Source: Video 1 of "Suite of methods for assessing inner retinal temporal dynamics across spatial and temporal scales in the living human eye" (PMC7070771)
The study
The authors use adaptive optics optical coherence tomography (AO-OCT), a label-free 3-D imaging method, with new image processing to look for temporal changes in the inner retina of living people, over seconds, minutes and one year.

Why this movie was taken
It belongs to the minutes-scale part. It shows subject S1 (age 27, no history of ocular disease), 12 degrees temporal to the fovea. Each image is an en face view about 5 µm on the vitreous side of the inner limiting membrane, the layer where the authors find bright, irregular cells they call macrophage-like. There is no dye: grey level is reflected light. Volumes were registered and averaged within successive time windows (0-5, 5-11 and 11-16 min, printed in the frames), so each image is an average, not a snapshot. The field is about 1.5 x 1.5 degrees; scale bar 100 µm (about 1 µm per pixel). The paper notes that an uneven, reflective membrane and reduced image quality make cells harder to delineate in this subject. It is unsure whether the file repeats the sequence or adds other views.

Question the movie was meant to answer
What, if anything, differs in the macrophage-like cells between time windows over about 16 min?

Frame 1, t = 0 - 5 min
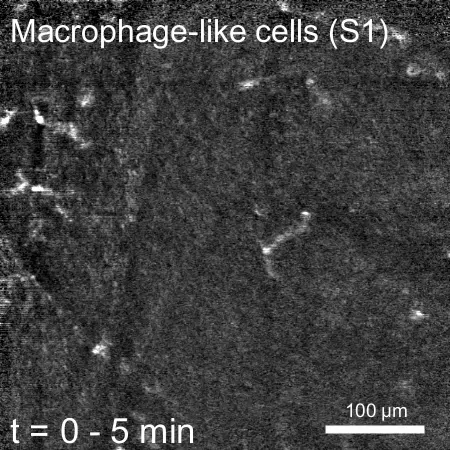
The system is the vitreous face of the retina, where scattered macrophage-like cells lie just above the inner limiting membrane, the basement membrane over the Müller cell endfeet. Their position and shape fit hyalocytes, the resident macrophages of the vitreous, but microglia or perivascular macrophages are also candidates: such cells stay plentiful after the vitreous detaches, so most may not be hyalocytes [PMC9329361]. With only reflected light and no marker, identity and activation state remain open. In other work hyalocytes help keep the vitreous transparent and survey their surroundings by extending and retracting processes within minutes, while staying in a confined area [PMC11377362]. Comparing averages over about 16 minutes tests whether these cells reshape or move on that scale in a healthy eye.

In this first window the cells are sparse and varied, with wide territories between them. One isolated cell near the centre has a bright bend, probably its soma, two slender arms about 50 and 30 µm long, the longer ending in a bright tip, and a short stub on a third side. Others are compact, with few or no resolvable processes, perhaps rounded or with arms outside this depth; the brightest, in the lower part of the field, sits over a retinal vessel that deeper images of this eye show. Toward one edge, brighter branched pieces may be several neighbouring cells, although reflections from the uneven membrane could contribute. Because five minutes are averaged, the sharp central arms probably held their position for much of that time, while faster processes would fade.

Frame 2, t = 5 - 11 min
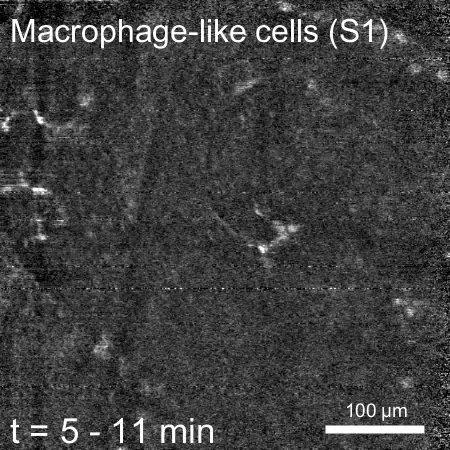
The isolated central cell rearranges its processes while its body stays put, the behaviour expected of a resident macrophage surveying its surroundings. Its bright bend has stayed within about 4 µm, which supports reading it as the soma. The long arm no longer reaches its former bright tip and now ends about 10 µm shorter in a thicker, forked end, one fork pointing toward a small spot that was already there and is little changed. The arm on the other side of the bend is fainter and shorter, about 20 µm instead of 30. From the side that had only a short stub, a thin process now reaches out about 60 µm.

Actin-driven extension and retraction probably underlies this. Growing that process within these two windows would take about 5 µm/min, twice the average 2.4 µm/min of surveying microglial tips in mouse brain slices [PMC4634193], so part of it may have tilted into this depth.

The largest change at the edge is in the upper branched cell, whose roughly 50 µm arm drops to about a third of its contrast beside a bright spot that stays. Residual eye-motion streaks blur the neighbour below it. A compact cell on the far side now appears as two spots, and several other compact cells dim in place while the central bend does not, so the dimming is local and could come from depth as easily as from the cells.

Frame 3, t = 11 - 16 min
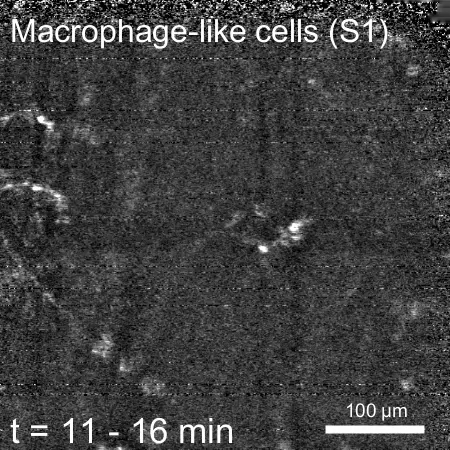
The central cell keeps its anchor but redistributes its processes again, so the change is not steady growth in one direction. The bright bend has moved less than 1 µm since the last window. Only about the first 20 µm of the thin 60 µm process is still traceable, faintly, with a new bright segment about 20 µm long lying across its former path. The rest may have retracted or left this depth; so brief an appearance strengthens the caution about its growth rate. The long arm, forked before, now ends in a bright clump about 16 µm across, larger than the roughly 10 µm bend, and reaches about 10 µm further again. The bend has not shrunk, so cytoplasm may be gathering in the arm without the body emptying into it. The shorter arm is barely above background.

At the edge, the lower cell's arm becomes one smooth arc as a gap of 15-20 µm fills in, joining its bright spot to a segment that had been detached; its former side branch is gone. The upper cell's bright spot now carries a short limb pointing along its faded arm. Weaker streaking makes some shape change plausible, though membrane reflections could contribute.

Several compact cells hold position. Three faint ones brighten and a spindle-shaped one nearly vanishes, opposite changes that probably reflect small depth shifts as much as movement.

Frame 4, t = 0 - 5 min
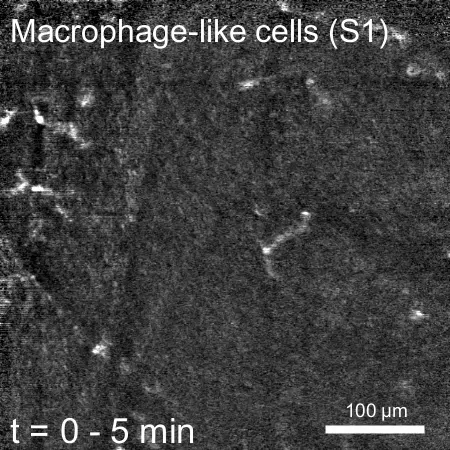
No new biological time has passed: the clock is back at 0-5 min, so the sequence has restarted and the cells have not reverted. Setting the first window beside the last does show the net change over about 11 minutes, and the cells mostly reshape around fixed points without migrating. The central cell's bend shifts only about 3 µm, in keeping with the 0.23 µm/min average reported for hyalocyte movement in other human eyes [PMC11377362]. Yet its short arm is nearly lost and its slender long arm becomes a thicker, clumped one of about the same reach. At the edge, two bright spots, possibly somata, also stay within about 6 µm while their arms differ. One cell's roughly 50 µm arm is bright early and reduced later to a short limb and a faint outer patch, while the neighbour's forked arm becomes a smooth arc. The outer segment of that arc already lies detached near its later position here, so the process was partly present from the start.

Such persistent anchors favour process remodelling, though depth shifts could still hide or reveal arms.

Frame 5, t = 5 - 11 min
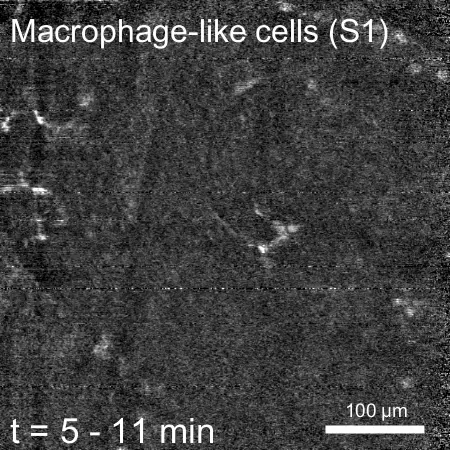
The clock has returned to 5-11 min, so this is the same remodelling seen again rather than a second round of it. The replay does show when the edge cells changed. The upper one has already largely lost its roughly 50 µm arm in this window, with only a faint, straighter trace left, while its presumed soma stays bright and fixed. A purely local loss beside a steady body fits retraction or a tilt out of this depth better than overall dimming. Below it, the neighbour keeps its bright spot, but streaking blurs its fork. A previously faint patch nearby brightens within about 10 µm of its old place, perhaps a cell or process entering this depth.

At the centre, one branch of the long arm's fork points at a small spot that keeps its place and nearly its brightness from the first window. A gap of about 10 µm separates them, and nothing in it stands clearly above background, so contact between two cells is not shown. Deeper images of the same eye place the spot within a few micrometres of a capillary's course, so it could be a separate small cell there or a reflection from the membrane over the vessel.

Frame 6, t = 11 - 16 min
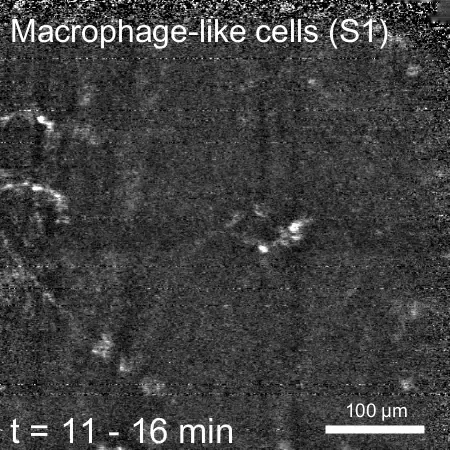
The clock again reads 11-16 min, so this is the same last interval replayed, and it refines how the edge cells changed. The lower one keeps its bright spot while its arm becomes a continuous arc, filling a gap of about 15-20 µm to a segment already present, though faint and streaked, in the middle window. This fits a curved process coming fully into this depth better than new growth at a tip. The patch below it that had brightened fades again, so whatever reached this depth did so only briefly. The upper cell's arm toward the image border also becomes a more continuous arc; similar changes in two neighbours suggest that membrane contour or depth may contribute.

At the centre, the small neighbouring spot keeps its place, and the clumped arm no longer points a branch at it.

Two of the brightening compact cells, with the brighter one beside them, lie within about 5 µm of the course of a retinal vessel seen in deeper images of this eye. The faint band leading to them, already visible in the first window, is therefore probably the membrane over that vessel. Such a position suits macrophages that keep to vessels, though three cells cannot show a preference. Here a local depth shift explains their brightening more simply than activation, but another compact cell far from the vessel also brightens, so it may not be the whole explanation.

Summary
Sparse macrophage-like cells lie on the vitreous face of the inner limiting membrane. They may be hyalocytes, but microglia and perivascular macrophages are also candidates, and other work argues that most are not hyalocytes [PMC9329361]. In other human eyes such cells survey their surroundings with processes that extend and retract within minutes around a nearly stationary body [PMC11377362]. The movie fits that pattern. At 0-5 min the central cell has a bright bend, probably its soma, two slender arms of about 50 and 30 µm, and a short stub. At 5-11 min the longer arm is shorter, thicker and forked, the short arm has faded, and a thin line about 60 µm long reaches out from the stub's side. By 11-16 min only about 20 µm of that line is traceable, the long arm ends in a bright clump, and the short arm is nearly gone, while the bend has moved only 3-4 µm. Two edge cells also keep bright spots while their arms differ: the upper one loses most of a 50 µm arm by 5-11 min, and the lower one's arm becomes a continuous arc by 11-16 min as a gap fills. Several compact cells stay in place, three of them over a retinal vessel. The sequence repeats the same windows, so these changes were seen only once.

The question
The movie answers partly. Cell shape differs between windows, mainly through processes that appear, shorten, thicken or vanish around fixed points; no cell clearly migrates. The central cell shows this best, because opposite changes occur in arms of one cell beside a steady bright bend: compare the 0-5, 5-11 and 11-16 min frames. The companion movie of a second subject, with clearer cells, shows the same behaviour over 13 min, with arms redrawn around steady bright nodes, so it is not peculiar to this eye. The edge-cell changes are less secure, since streaking and membrane reflections affect them, and changes in compact-cell brightness go in both directions and may be depth shifts. A single depth averaged over 5-6 min cannot separate extension and retraction from tilting into or out of the plane, nor give true speeds. Identity, function and activation state remain unanswered.

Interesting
First, the central cell's long arm ends at 11-16 min in a clump about 16 µm across, larger than the roughly 10 µm presumed soma, which has neither shrunk nor moved. Cytoplasm may be gathering in that arm, it may hold ingested material, or a folded process or second cell may lie there. I am confident of the clump and unsure of its cause; longer imaging with full depth stacks would show whether the bend later follows.

Second, three compact cells line up within about 5 µm of a retinal vessel that deeper images of the same eye reveal. They could be perivascular macrophages, or the raised membrane there may simply bring cells into this depth. Confidence is high for the position and low for its meaning; counting cells on and off vessels over larger fields, at depths that follow the membrane, would test it.

Third, the thin 60 µm line is unusually straight and brief. It could be a fast process or a vitreous collagen fibre crossing this depth. Its base lies where the cell already had a stub, which favours a process, but growth within the two windows would need about 5 µm/min, twice the average of surveying microglial tips in mouse brain slices [PMC4634193]. Confidence is low to moderate; tracing it through neighbouring depths would show whether it joins the cell or continues past it, and repeat sessions would show whether it recurs.

